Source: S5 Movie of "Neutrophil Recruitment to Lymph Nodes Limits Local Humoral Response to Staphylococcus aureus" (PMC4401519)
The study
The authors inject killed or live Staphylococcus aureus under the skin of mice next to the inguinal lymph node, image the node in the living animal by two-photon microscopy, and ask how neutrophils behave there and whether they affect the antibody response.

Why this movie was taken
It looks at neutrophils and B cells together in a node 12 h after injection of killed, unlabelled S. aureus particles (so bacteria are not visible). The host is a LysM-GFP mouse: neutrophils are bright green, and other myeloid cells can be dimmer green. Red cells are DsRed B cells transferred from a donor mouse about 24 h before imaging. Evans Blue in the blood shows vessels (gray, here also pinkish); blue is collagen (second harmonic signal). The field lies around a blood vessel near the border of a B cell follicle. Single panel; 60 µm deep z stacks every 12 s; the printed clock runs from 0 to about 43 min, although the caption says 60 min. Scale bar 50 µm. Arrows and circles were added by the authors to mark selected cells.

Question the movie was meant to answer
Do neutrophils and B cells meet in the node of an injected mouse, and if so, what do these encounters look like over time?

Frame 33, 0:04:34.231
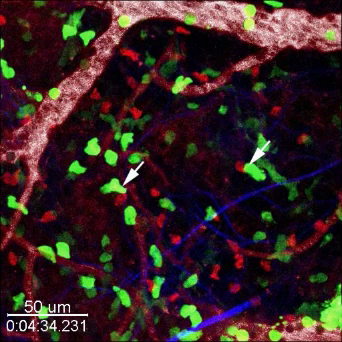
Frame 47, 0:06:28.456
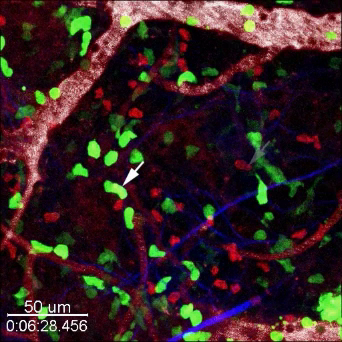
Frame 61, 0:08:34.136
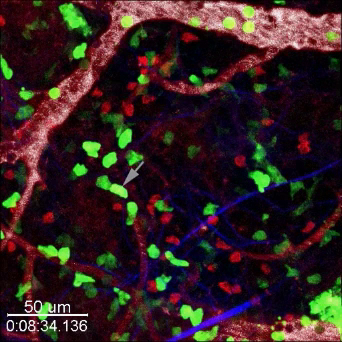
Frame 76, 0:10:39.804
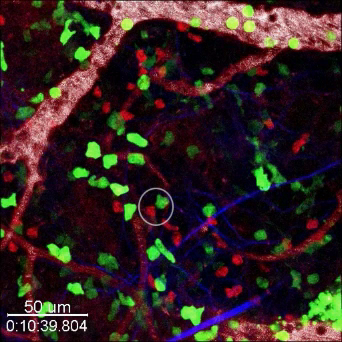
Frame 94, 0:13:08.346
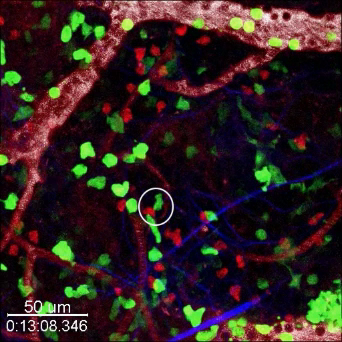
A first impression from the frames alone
Intravascular GFP cells arrest for tens of minutes without polarising, crawling or leaving. Round GFP cells rise from two or three to roughly a dozen. Most keep a smooth round shape and nearly the same place, some for over 30 min. In other vascular beds, arrested neutrophils usually flatten, polarise and crawl within minutes, so long arrest without polarisation needs explaining. Cells in the side branch do elongate and crawl, so GFP cells in this field are capable of it. Possible reasons (inference): endothelium that supports arrest but gives no crawling cue, higher shear, a non-neutrophil identity, or adhesion promoted by repeated laser exposure.

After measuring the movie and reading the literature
Neutrophils parked round inside a lymph node vessel
In one mouse, seven clearly tracked white cells stuck inside one large lymph node vessel stayed ball-shaped and nearly still for 33 to 43 minutes instead of flattening and crawling, and the movie cannot tell us why.

The cause is untested: no flow, vessel marker, Ly6G, integrin block, temperature or unscanned vessel exists for this movie. What follows is a secure description with an open explanation.

After adhesion, neutrophils in other venules polarise and crawl (PMC4007766). In the main vessel of S5, 7 of 7 cleanly tracked GFP cells do not. With repeats dropped and drift removed, they remain 33-43 min, to the end of the movie, about 7 um wide, with median aspect ratios 1.07-1.20. The same measurement finds elongation in 46% of tissue observations. Three trunk tracks at the image borders were not clean and are not counted. The number of cells rises from 2 to about 10 and levels off.

Two corrections to the first reader follow. Stopping is gradual: 4 of the 7 slid 4-8 um the same way in their first 8.5 min, still round. And the vessels do not divide cleanly: one branch cell crawls 43 um, but another stays round and fixed for the whole movie. A few GFP-negative round bodies also become fixed.

The behaviour is not general. In S1, 2 of 28 long in-vessel tracks are round and static and 11 are elongated; in S2, 17 tracks move at a median 3.0 um/min. S4, the same condition, shows no build-up but cannot resolve shape.

A failing preparation is a serious rival but is not proven. B cells slow in 33 of 39 paired tracks (31 of 33 and 12 of 13 at stricter thresholds). Tissue GFP cells give 14 of 18 (p 0.03), but 9 of 13 and 6 of 8 at stricter thresholds (p about 0.46), and the brightest group does not slow. In S6, GFP cells do not slow in pairs (9 of 18), but red cells fall by thirds, so that control is imperfect. Tissue GFP cells also stay elongated to the end. Laser-driven adhesion stays possible; S2 and S4 speak against it as a general effect.

The paper reports arrest in node vessels for CFA and quantifies GFP in HEVs (Fig 1). S2 Fig D shows roundish GFP cells over a vessel without comment. Stationary luminal neutrophils and separation of arrest from crawling are already known. What is left is one vessel tree in one animal: long, round, unperturbed arrest in a node. I rate it a new case of a known kind, modest interest, cause unknown.

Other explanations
1) Declining or stressed preparation, 30% (first favoured, now lowered). For: B cells slow, in 33 of 39, 31 of 33 and 12 of 13 paired tracks at three thresholds (p 0.0001, 0.00001, 0.003). Against: tissue GFP slowing is not robust - 14 of 18 slower at the low threshold (p 0.03), but 9 of 13 (p 0.45) and 6 of 8 (p 0.46) at higher ones, and the brightest group rises in the last third. The S6 control is not clean for red cells: per-track medians also fall by thirds (2.73 to 1.42), though paired tracks do not clearly slow (16 of 26, p 0.08; 10 of 19; 8 of 15). S6 GFP does not slow when paired (9 of 18, 8 of 15, 6 of 12). First arrivals were already round in the first minutes. 
2) Adhesion promoted by laser plus Evans Blue, 20%. For: count rises during imaging; some GFP-negative bodies fix too. Against: levels off; S2, with a deliberate burn, shows no rise and moving cells; S4 shows no rise. Missing test: unscanned vessel; cannot be run. 
3) Monocytes or non-responsive neutrophils, 10%. Missing test: Ly6G; cannot be run. 
4) Projection hides flattening, 5%: f67 and f72 at the side wall are circular in profile and diameters are those of unspread cells; z is not available.

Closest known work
Nearest: PMC4007766 (opened): LysM-GFP neutrophils in cremaster venules polarise and crawl after adhesion, and the paper already defines stationary luminal cells (<5 um displacement); ICAM-2 loss disturbs crawling. Same cell class and reporter. Left as new: a lymph node venule at 12 h, round shape measured, dwell of 33-43 min in 7 cells, slow slide before stopping - in one vessel. PMC4401519 (source, opened): arrest in node vessels, not this dwell or shape. PMC6699825 (opened): PILR-alpha loss raises attachment, lowers crawling initiation 45% in vitro. PMC3603207 (opened): p38 inhibition impairs crawling initiation; cites LFA-1 for adhesion, Mac-1 for crawling. PMC4192594 (opened): S. aureus in skin, elongated capillary crawlers; uses 'stationary 30 s' as adherent. PMC9715433 (opened): lymphocytes cross HEV endothelium in minutes. PMC6754587 and PMC8231499: seen as search results only. The searches returned no paper on long round arrest in node venules, but they cover open papers only.

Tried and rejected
My own earlier claim that the whole field, neutrophils included, slows and that S6 does not: withdrawn in part. It holds for B cells in paired tracks; for GFP cells it fails at higher thresholds, and S6 red cells also fall when measured by thirds. Repeated frames and drift as cause of stillness: rejected. Pipeline blind to elongation: rejected by tissue and branch cells. 'Round in trunk, crawling in branch': rejected by the round branch cell. First S1 tracker fragmented cells, so its 106 of 146 early endings are not read as departures.

